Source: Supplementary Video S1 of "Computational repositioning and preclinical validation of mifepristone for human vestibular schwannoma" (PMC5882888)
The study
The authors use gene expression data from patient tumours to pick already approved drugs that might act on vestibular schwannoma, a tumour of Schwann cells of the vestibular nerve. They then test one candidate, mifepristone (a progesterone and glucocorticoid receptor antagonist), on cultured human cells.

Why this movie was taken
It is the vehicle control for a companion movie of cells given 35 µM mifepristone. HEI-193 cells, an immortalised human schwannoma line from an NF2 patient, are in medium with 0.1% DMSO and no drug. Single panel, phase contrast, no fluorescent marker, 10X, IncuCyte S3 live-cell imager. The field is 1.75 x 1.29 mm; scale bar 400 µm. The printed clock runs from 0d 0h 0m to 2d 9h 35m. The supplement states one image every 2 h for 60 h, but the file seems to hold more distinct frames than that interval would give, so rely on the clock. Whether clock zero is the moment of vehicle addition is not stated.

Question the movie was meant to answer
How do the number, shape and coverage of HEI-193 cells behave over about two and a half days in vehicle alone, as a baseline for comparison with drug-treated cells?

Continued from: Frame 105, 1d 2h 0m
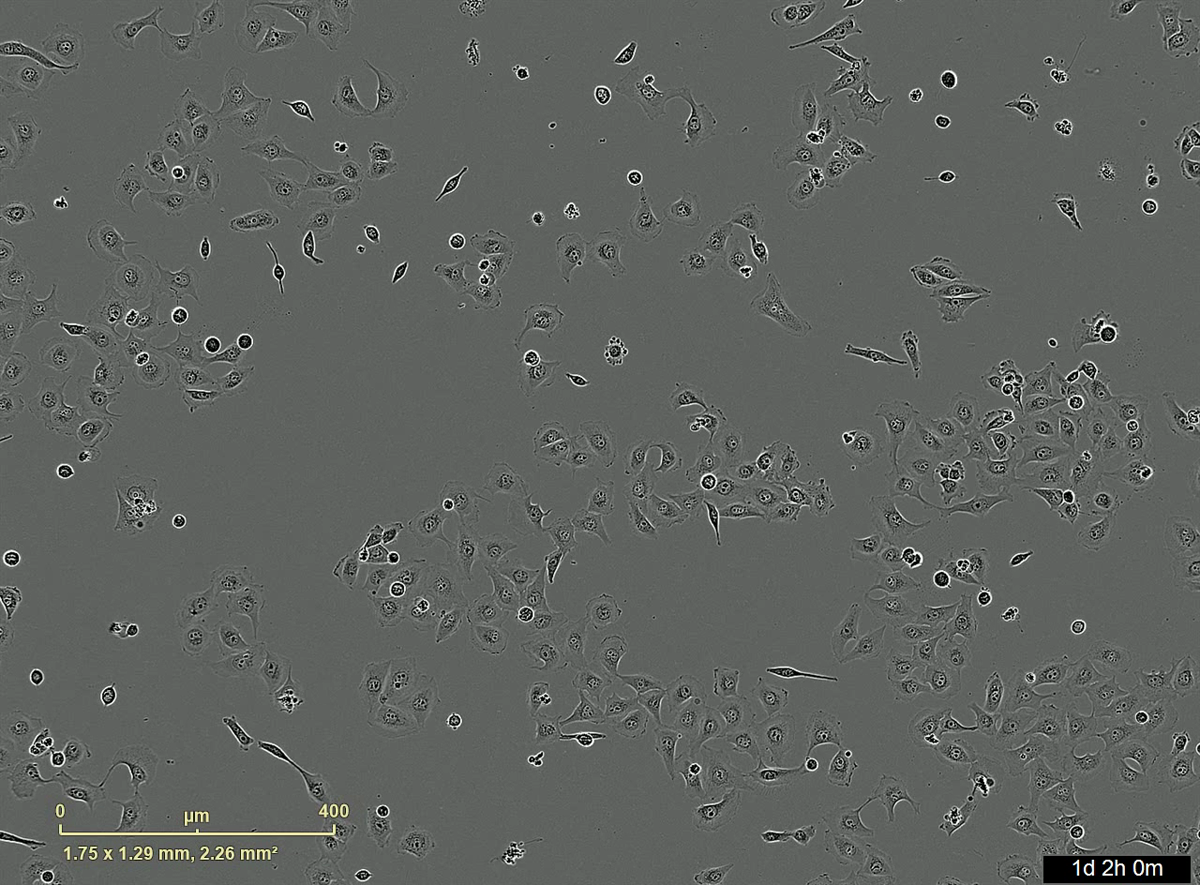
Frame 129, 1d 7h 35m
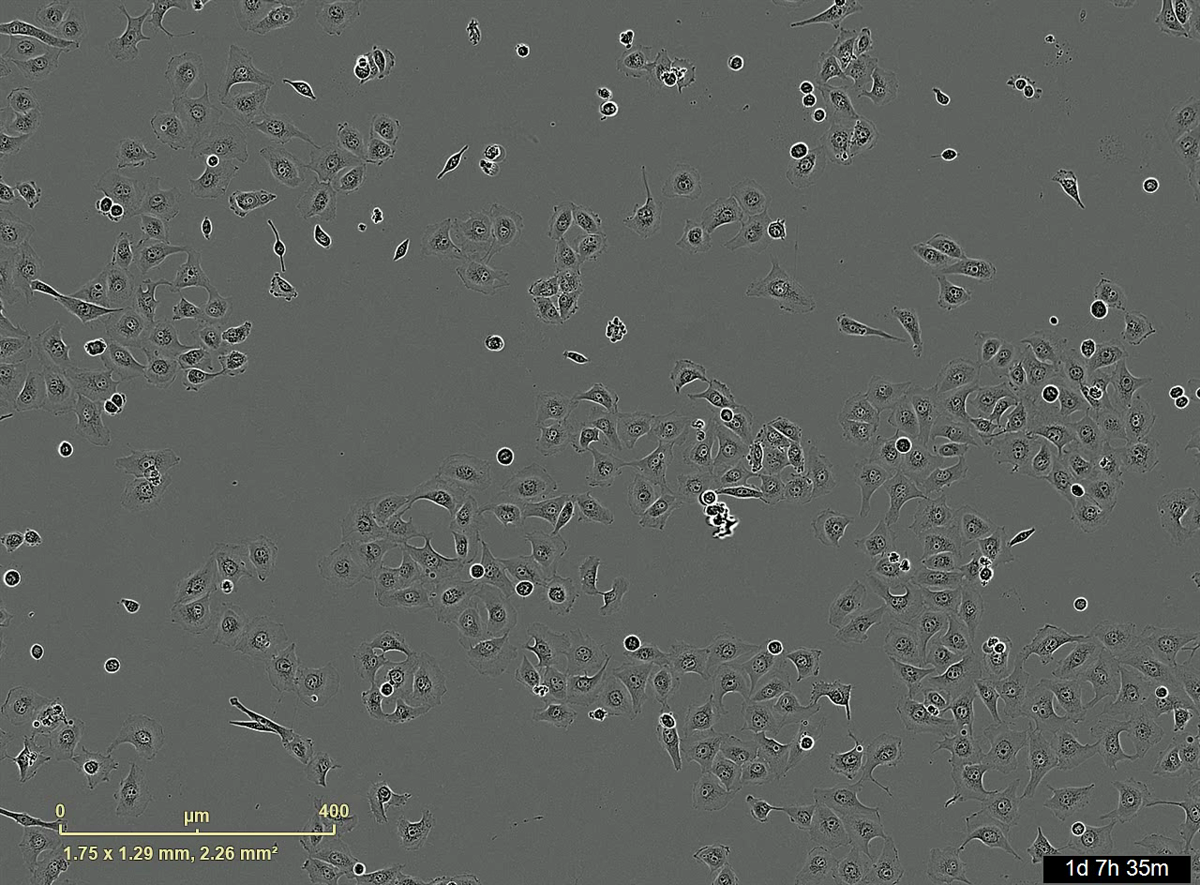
HEI-193 growth is compounding locally, as neighbouring cells divide within hours of each other. In the sparse upper-central area, two flat cells stand side by side; by 1d 4h one is a sphere still tethered by a thin strand, by 1d 6h four small, ruffled cells occupy the site, and by 1d 7h 35m they have spread. Just below, another pair yields a compact stack by 1d 6h, then a foursome, though round material there makes parentage less certain. Such near-synchrony fits sisters, which often share cycle length in other lines, but these lineages were not traced.

Daughters flatten quickly while remaining clustered, and the compact knot at the central island's left edge has spread, so coverage rises with few new colonies.

Turnover continues: a sphere at the tip of one cell's process is gone by 1d 7h 35m, probably detached, yet the process persists. Below the central row, an irregular blebbed clump replaces a spindle, either dying cells or settled debris. Isolated spindles barely change.

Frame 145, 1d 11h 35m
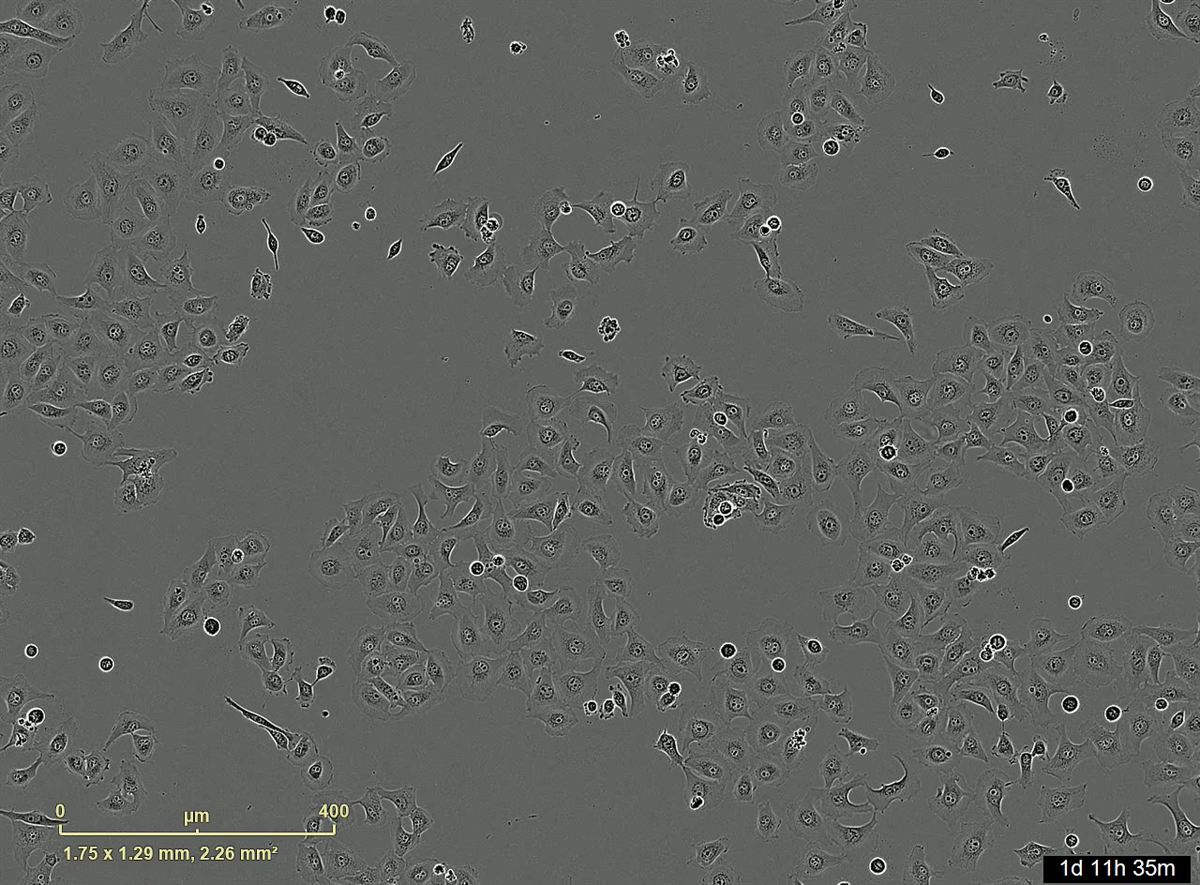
The HEI-193 cells are turning recent divisions into wider coverage, as daughters spread and crawl apart. The upper-central foursomes are eight cells by 1d 9h 35m; by 1d 11h 35m eight flat, ruffled cells are scattered there, some forming a loose ring around bare substrate. Count is preserved while area grows, so migration extends the colony, probably through Rac-driven protrusion pulling against weak junctions.

Division continues. The isolated colony that went from four to eight at 14-18 h rounds up again: spheres and compact pairs stand in it at 1d 9h 35m, and it numbers about 13 by 1d 11h 35m. These cells are therefore cycling roughly every 17 h. A sphere at the central island's edge is replaced by a compact pair by 1d 9h 35m, then by flat cells. New spheres within the lower-right sheet are probably entering mitosis, so local contact has not stopped cycling.

The blebbed clump below the central row is replaced by smooth, round cells, then by a ruffled patch with round cells over it. At least some cells there are alive, but whether the clump itself respread or neighbours moved in is not resolved. Another blebbed knot and several isolated spindles persist.

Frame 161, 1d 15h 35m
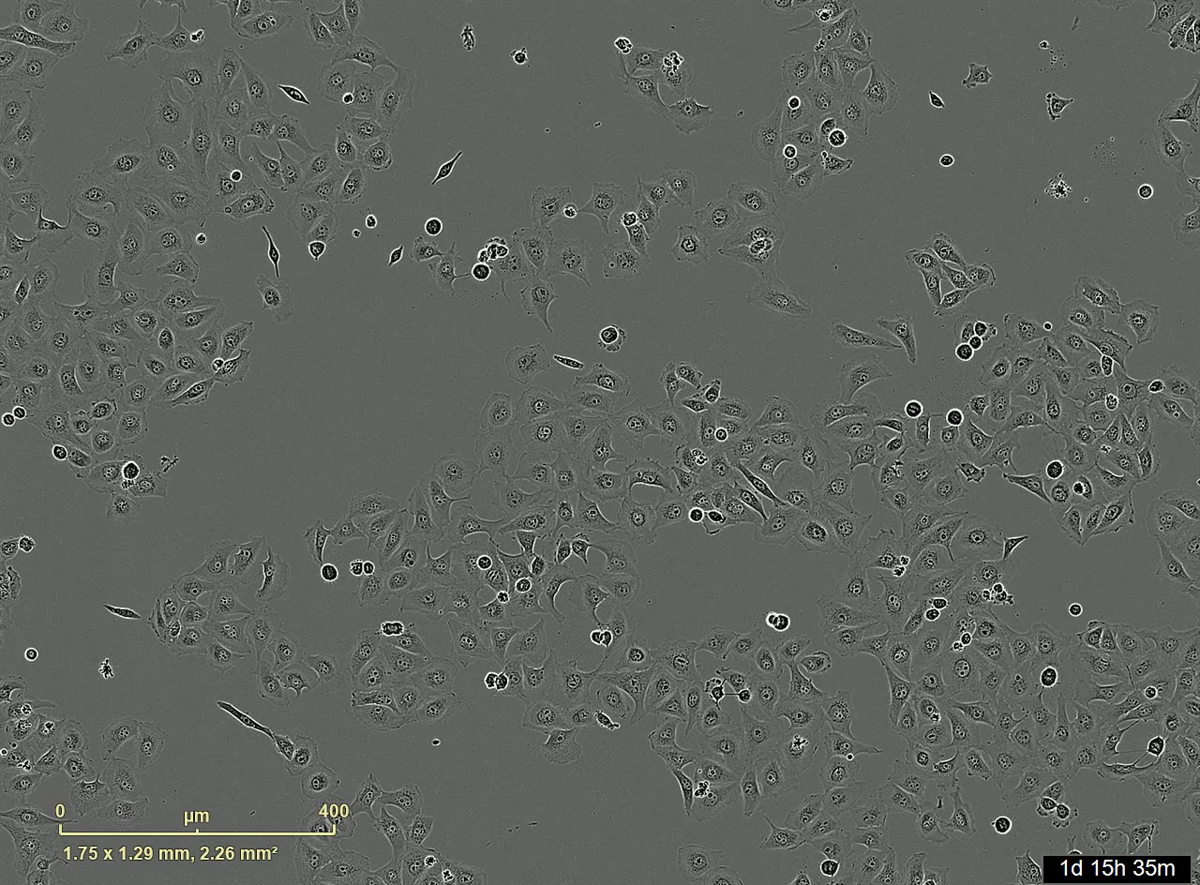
HEI-193 cells are completing another round of division while their colonies grow into continuous sheets. Most spheres in the lower-right sheet at 1d 11h 35m are gone by 1d 13h 35m, with flat cells at their sites, supporting my reading of mitosis. By 1d 15h 35m new spheres and compact pairs have appeared, and two small, rounded cells are joined by a straight strand, probably sisters still sharing a cytokinetic bridge. Rounding persists inside crowded areas, so contact is not stopping the cycle, as weak merlin restraint would predict.

Daughters also extend coverage: the ruffled patch below the central row has spread into its neighbours, and the two upper-left groups have joined.

Death runs alongside. A tapered upper-right cell breaks into a fragmented cluster, probably apoptosis. However, the blebbed knot above the central island, which formed when a spindle shortened and blebbed at 12-14 h and stayed so for some 22 h, is replaced by a smooth sphere, then one with a thin skirt, so it may still be alive. One spindle in the right-hand sheet broadens into a triangular cell; other isolated spindles stay fixed.

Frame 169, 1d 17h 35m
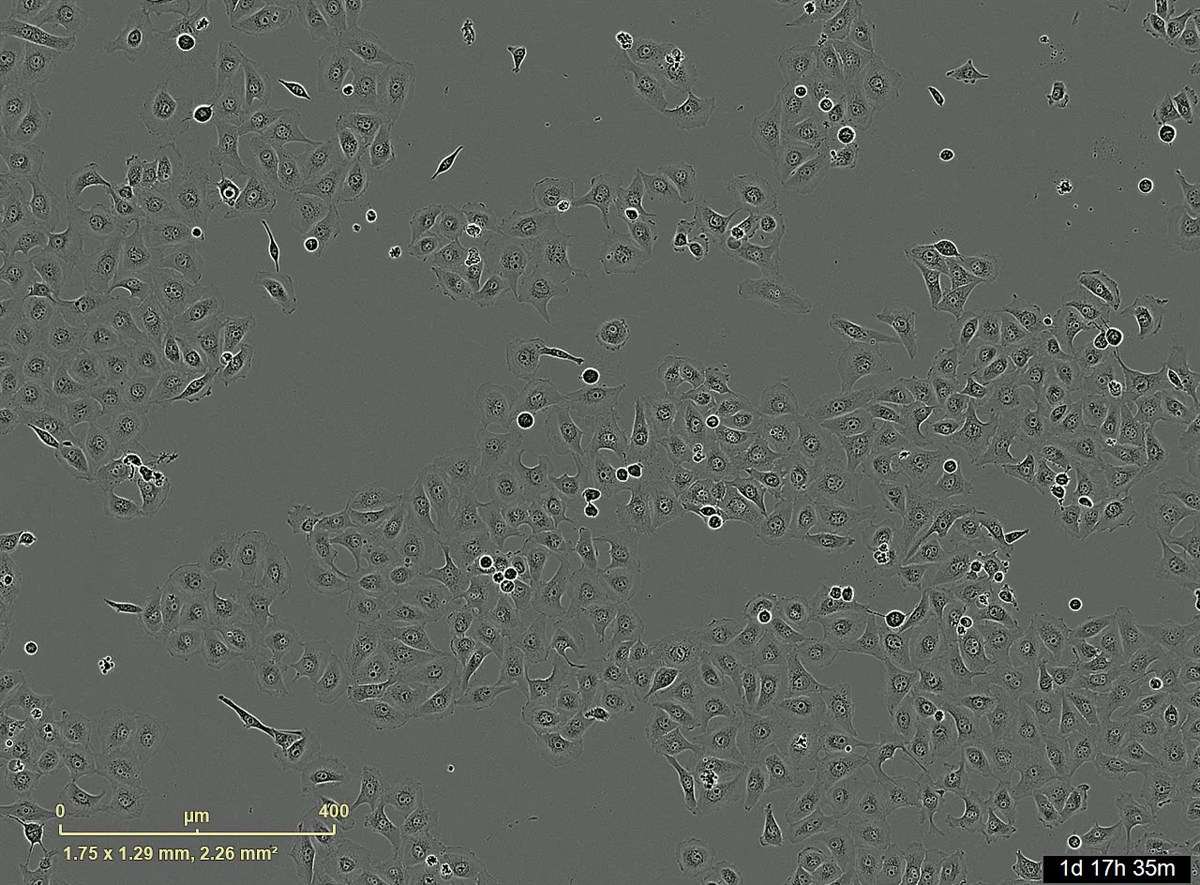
HEI-193 cells are finishing one set of divisions and starting another, so coverage grows without the population pausing. Along the central island's left side, round pairs and spheres are now flat cells, and in the right-hand sheet two spheres and a compact trio are replaced by spread cells. Meanwhile, two flat cells inside the island are replaced by compact pairs, as is one in the upper-central colony, so rounding and cleavage fit within 2 h. A new sphere at the right-hand sheet's edge keeps a strand to its flat neighbours, probably a retraction fibre. The round pair beside the bare gap appears to have flattened into it, so respreading daughters help narrow it.

The skirted sphere above the island has flattened as one cell with a visible nucleus. It had blebbed for about 22 h, so in this line even prolonged blebbing need not mean death. Stalled adhesion, a failed mitosis or reversal of apoptosis could each explain it; other cells have recovered after apoptotic blebbing once the stimulus was removed (PMC6170572), but nothing here reports caspase activity.

An isolated round cell at the upper centre becomes a small triangle, whereas a short spindle becomes a blebbed knot and an upper-right blebbed cell shrinks, both probably dying.

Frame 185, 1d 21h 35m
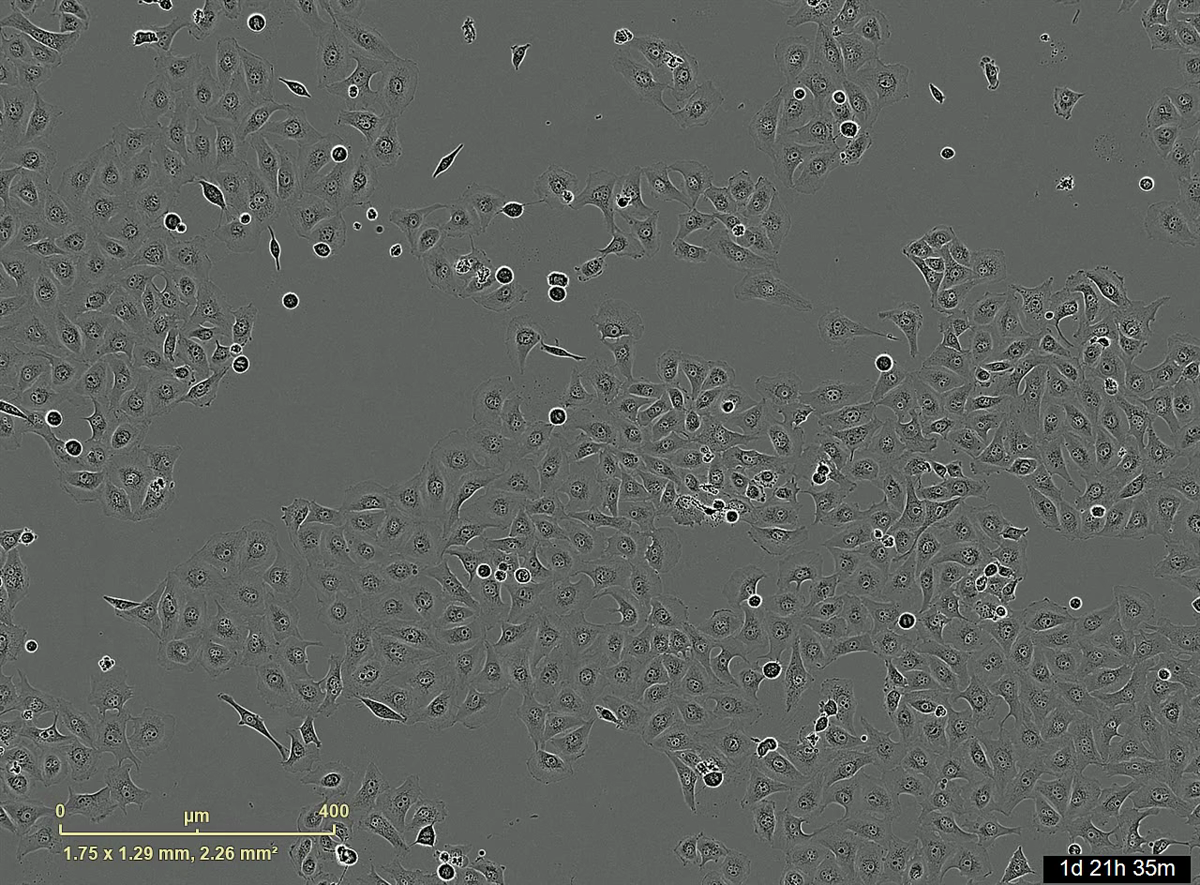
The HEI-193 colonies are fusing, as division supplies cells and daughters spread into the gaps. The inlet between the central island and the right-hand sheet is largely crossed by flat cells, and the lower-left patch has merged with the island. The strand-bearing sphere and the round pair beside it gave way to spread cells by 1d 19h 35m. In the upper-central colony, a round pair present at 1d 19h 35m is flattened by 1d 21h 35m, so re-adhesion again takes under 2 h.

Rounding continues both at edges and in crowded interiors. An isolated flat cell right of the left-hand sheet is replaced by a sphere, and a flat upper-central cell by a compact pair. Proliferation thus needs neither contact nor open space, and crowding has not visibly halted it, consistent with weak merlin restraint.

Other round cells and an upper spindle stay fixed, so they are probably arrested or dying, not mitotic. A ragged patch with round cells in the central island could be respreading daughters or death. The widest gap remains mostly bare.

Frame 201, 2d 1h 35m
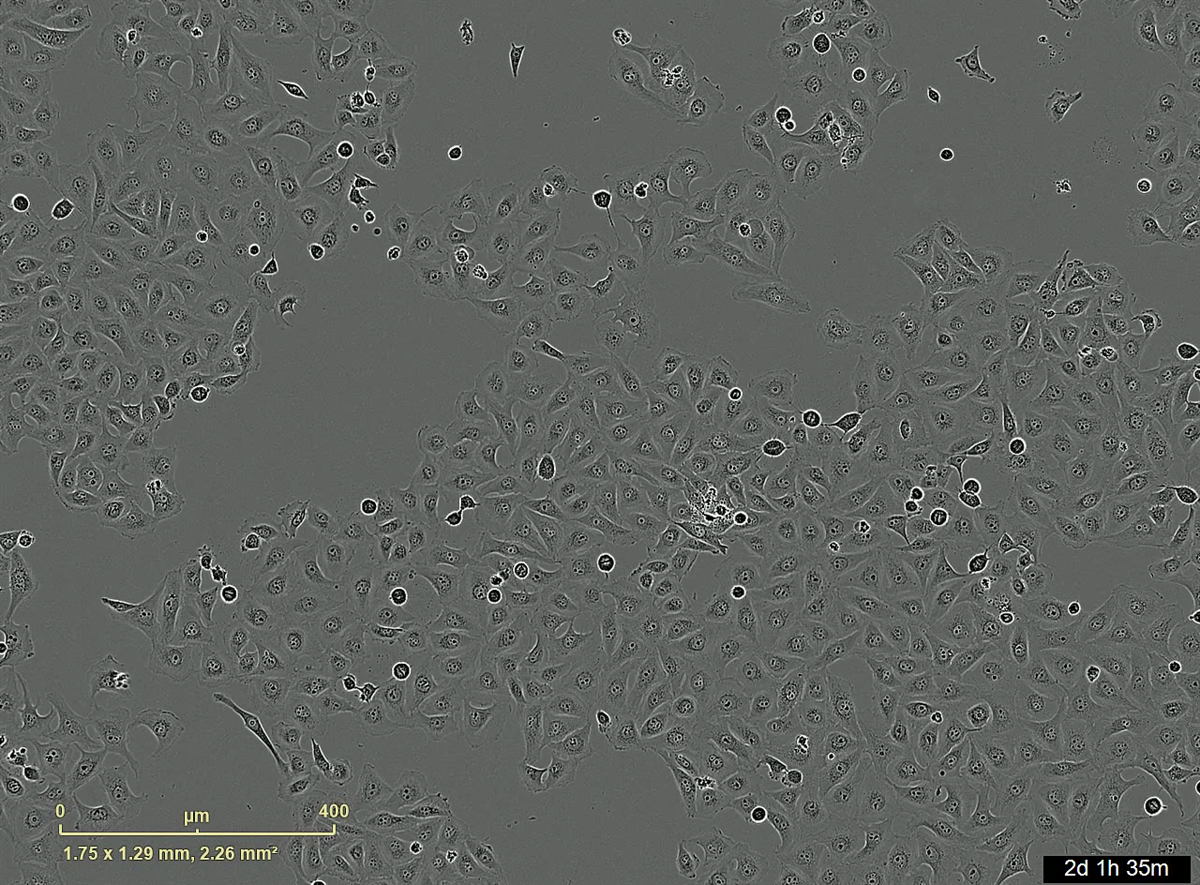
The HEI-193 colonies continue to fuse as another set of divisions is converted into flat tissue. The compact upper-central pair has flattened by 1d 23h 35m, confirming a division, and by 2d 1h 35m spread cells link that colony to the central island. In the right-hand sheet, two spheres and a compact stack give way to flat cells by 1d 23h 35m, and small internal gaps narrow as neighbours protrude into them.

A new cohort has rounded by 2d 1h 35m, with spheres and pairs scattered through the crowded sheet and the island's left side. Mitotic entry therefore probably continues under close contact, still fitting weak merlin restraint, although the widest gap remains largely bare.

The island's ragged patch has not respread over 4 h and persists as granular material with flat cells arranged around it. This now favours death, perhaps with neighbours closing around the remains. Correcting my view of the upper spindle as fixed, a sphere has replaced it, either mitotic or detaching.

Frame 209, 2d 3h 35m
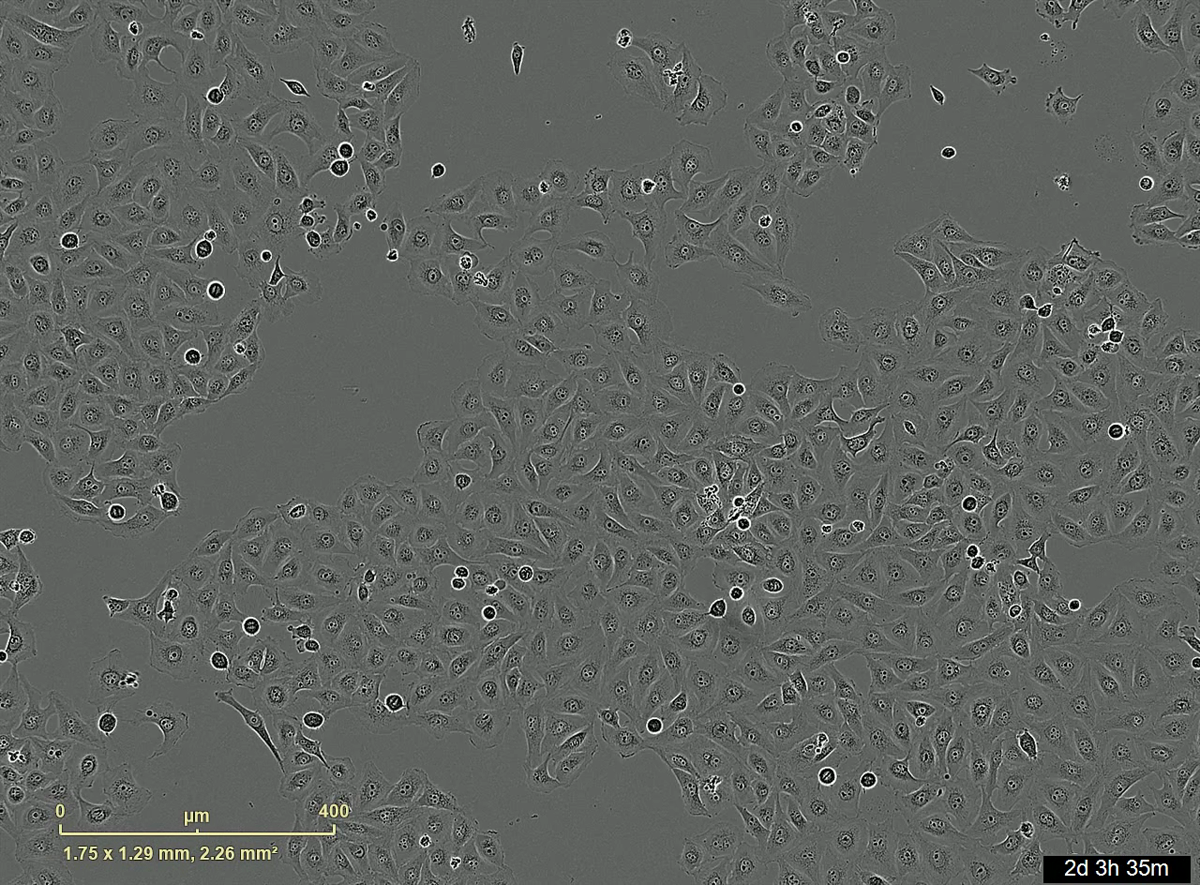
Many of the HEI-193 cells that had rounded in the last cohort were in mitosis, and the sheet has already reabsorbed them. At 2d 1h 35m several large spheres in the right-hand sheet hold a dense central bar, probably chromosomes aligned at metaphase. By 2d 3h 35m most of these have given way to ruffled or flat cells, and the round pair beside a small internal gap is gone with spread cells filling it. Other large round cells now stand below the ragged patch and in the left-hand sheet, so crowding still has not stopped cycling.

Small, dense spheres persist unchanged nearby, so they are probably dead or arrested cells that do not contribute to growth.

The ragged patch has shrunk as flat neighbours press around it, supporting death with closure of the defect. A new granular patch at the right-hand sheet's upper edge could be dying or respreading cells. The island's left margin is flatter, but the widest gap stays open.

